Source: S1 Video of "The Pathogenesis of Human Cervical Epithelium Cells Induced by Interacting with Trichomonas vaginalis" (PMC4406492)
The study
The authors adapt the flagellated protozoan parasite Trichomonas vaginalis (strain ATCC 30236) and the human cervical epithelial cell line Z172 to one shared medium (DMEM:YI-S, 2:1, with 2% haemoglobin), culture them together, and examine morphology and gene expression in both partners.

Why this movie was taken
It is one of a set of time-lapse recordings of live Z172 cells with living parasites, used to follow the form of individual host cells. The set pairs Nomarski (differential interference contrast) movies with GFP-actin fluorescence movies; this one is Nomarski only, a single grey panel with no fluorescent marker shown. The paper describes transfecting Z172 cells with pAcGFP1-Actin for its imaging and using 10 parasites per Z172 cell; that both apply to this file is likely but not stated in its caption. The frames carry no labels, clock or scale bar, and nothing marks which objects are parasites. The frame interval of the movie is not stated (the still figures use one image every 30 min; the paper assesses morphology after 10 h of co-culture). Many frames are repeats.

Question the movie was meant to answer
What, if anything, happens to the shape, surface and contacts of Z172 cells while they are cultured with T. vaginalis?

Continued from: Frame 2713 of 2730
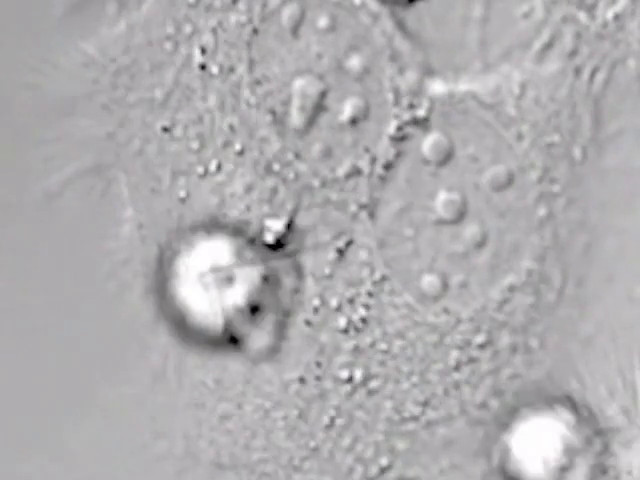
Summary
Z172 cervical cells stay flat when adhesion to substrate and neighbours balances actomyosin tension; probable trichomonads, driven by flagella not resolved here, repeatedly test that balance. At frame 79 two host cells are widely spread, with distinct nucleoli and a parasite in a gap between their edges. Vacuoles start in the upper cell by about 331–367. From 367 to 649 a flattened parasite crosses the lower cell's territory, displacing its cytoplasm, probably from beneath, and emerges in that gap; it holds there, tethered by a thin strand, and has let go by 961. Both cells draw inward: in the paired GFP-actin movie of this field, host-covered area falls by more than a third between 361 and 1516. By 1519 the upper cell is rounded around two large, separate vacuoles, while the lower is narrower and tethered to a neighbour by a taut arm. From 1849 to 2509 the largest vacuole keeps widening, the contact smooths and the lower cell extends a lobe. Frame 2713 belongs to a replay of the opening, not recovery. Real times are unknown, and recording probably breaks or refocuses at about 366 and 1521.

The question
Partly. The Z172 cells change shape: broad and flat at 79, drawn in at 1153, narrower below and rounded above at 1519. Free edges become smooth and thickened, with probable retraction fibres. The upper cell's largest vacuole roughly doubles in width from its first clear outline to the end. The contact smooths by 2179 but never visibly opens, and the arm narrows yet holds. The two main cells neither bleb nor rupture, unlike the cells in the companion movies titled apoptosis (heavy blebbing) and cytolysis (a huge clear bleb); this movie's title card reads "Disruption". The neighbour at the arm's end does push out rounded, actin-labelled lobes. The movie does not show that parasites cause these changes: it has no parasite-free control or time scale, and parasite identity is inferred. In HeLa cells, *T. vaginalis* causes rounding, opening of contacts and loss of stress fibres, and a cocktail of protease inhibitors prevents detachment (PMC9696988).

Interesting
1. A flat parasite appears to travel under a living host cell (367–649): a dark patch in host GFP-actin moves with it until it emerges in the gap. Displacement of cytoplasm is clear; whether it lies beneath the cell or in a groove above is not. Confocal sections with labelled parasites, plus a marker of host adhesions such as paxillin, would show whether it peels the cell from the substrate.

2. Vacuolation is uneven: the upper cell forms large vacuoles while its attached neighbour does not, although the parasite crossed the neighbour (367–1519). This could reflect local parasite exposure, macropinocytosis or prior stress. The difference is clear; its cause is not. Fluid-phase dextran, LAMP1 labelling and parasite-conditioned medium, against parasite-free controls, would help. The two large vacuoles also press together without visibly fusing (1513–2509); Rab5 and Rab7 imaging could test whether they differ in identity.

3. The gap between the hosts is already there, with a parasite in it, at the start (79), and persists after parasites leave (1153). Parasites may prefer a weak edge, or may have weakened it before filming began. The overlap is clear; causation is a guess. Labelled parasites, protease inhibitors and inert beads could separate these.

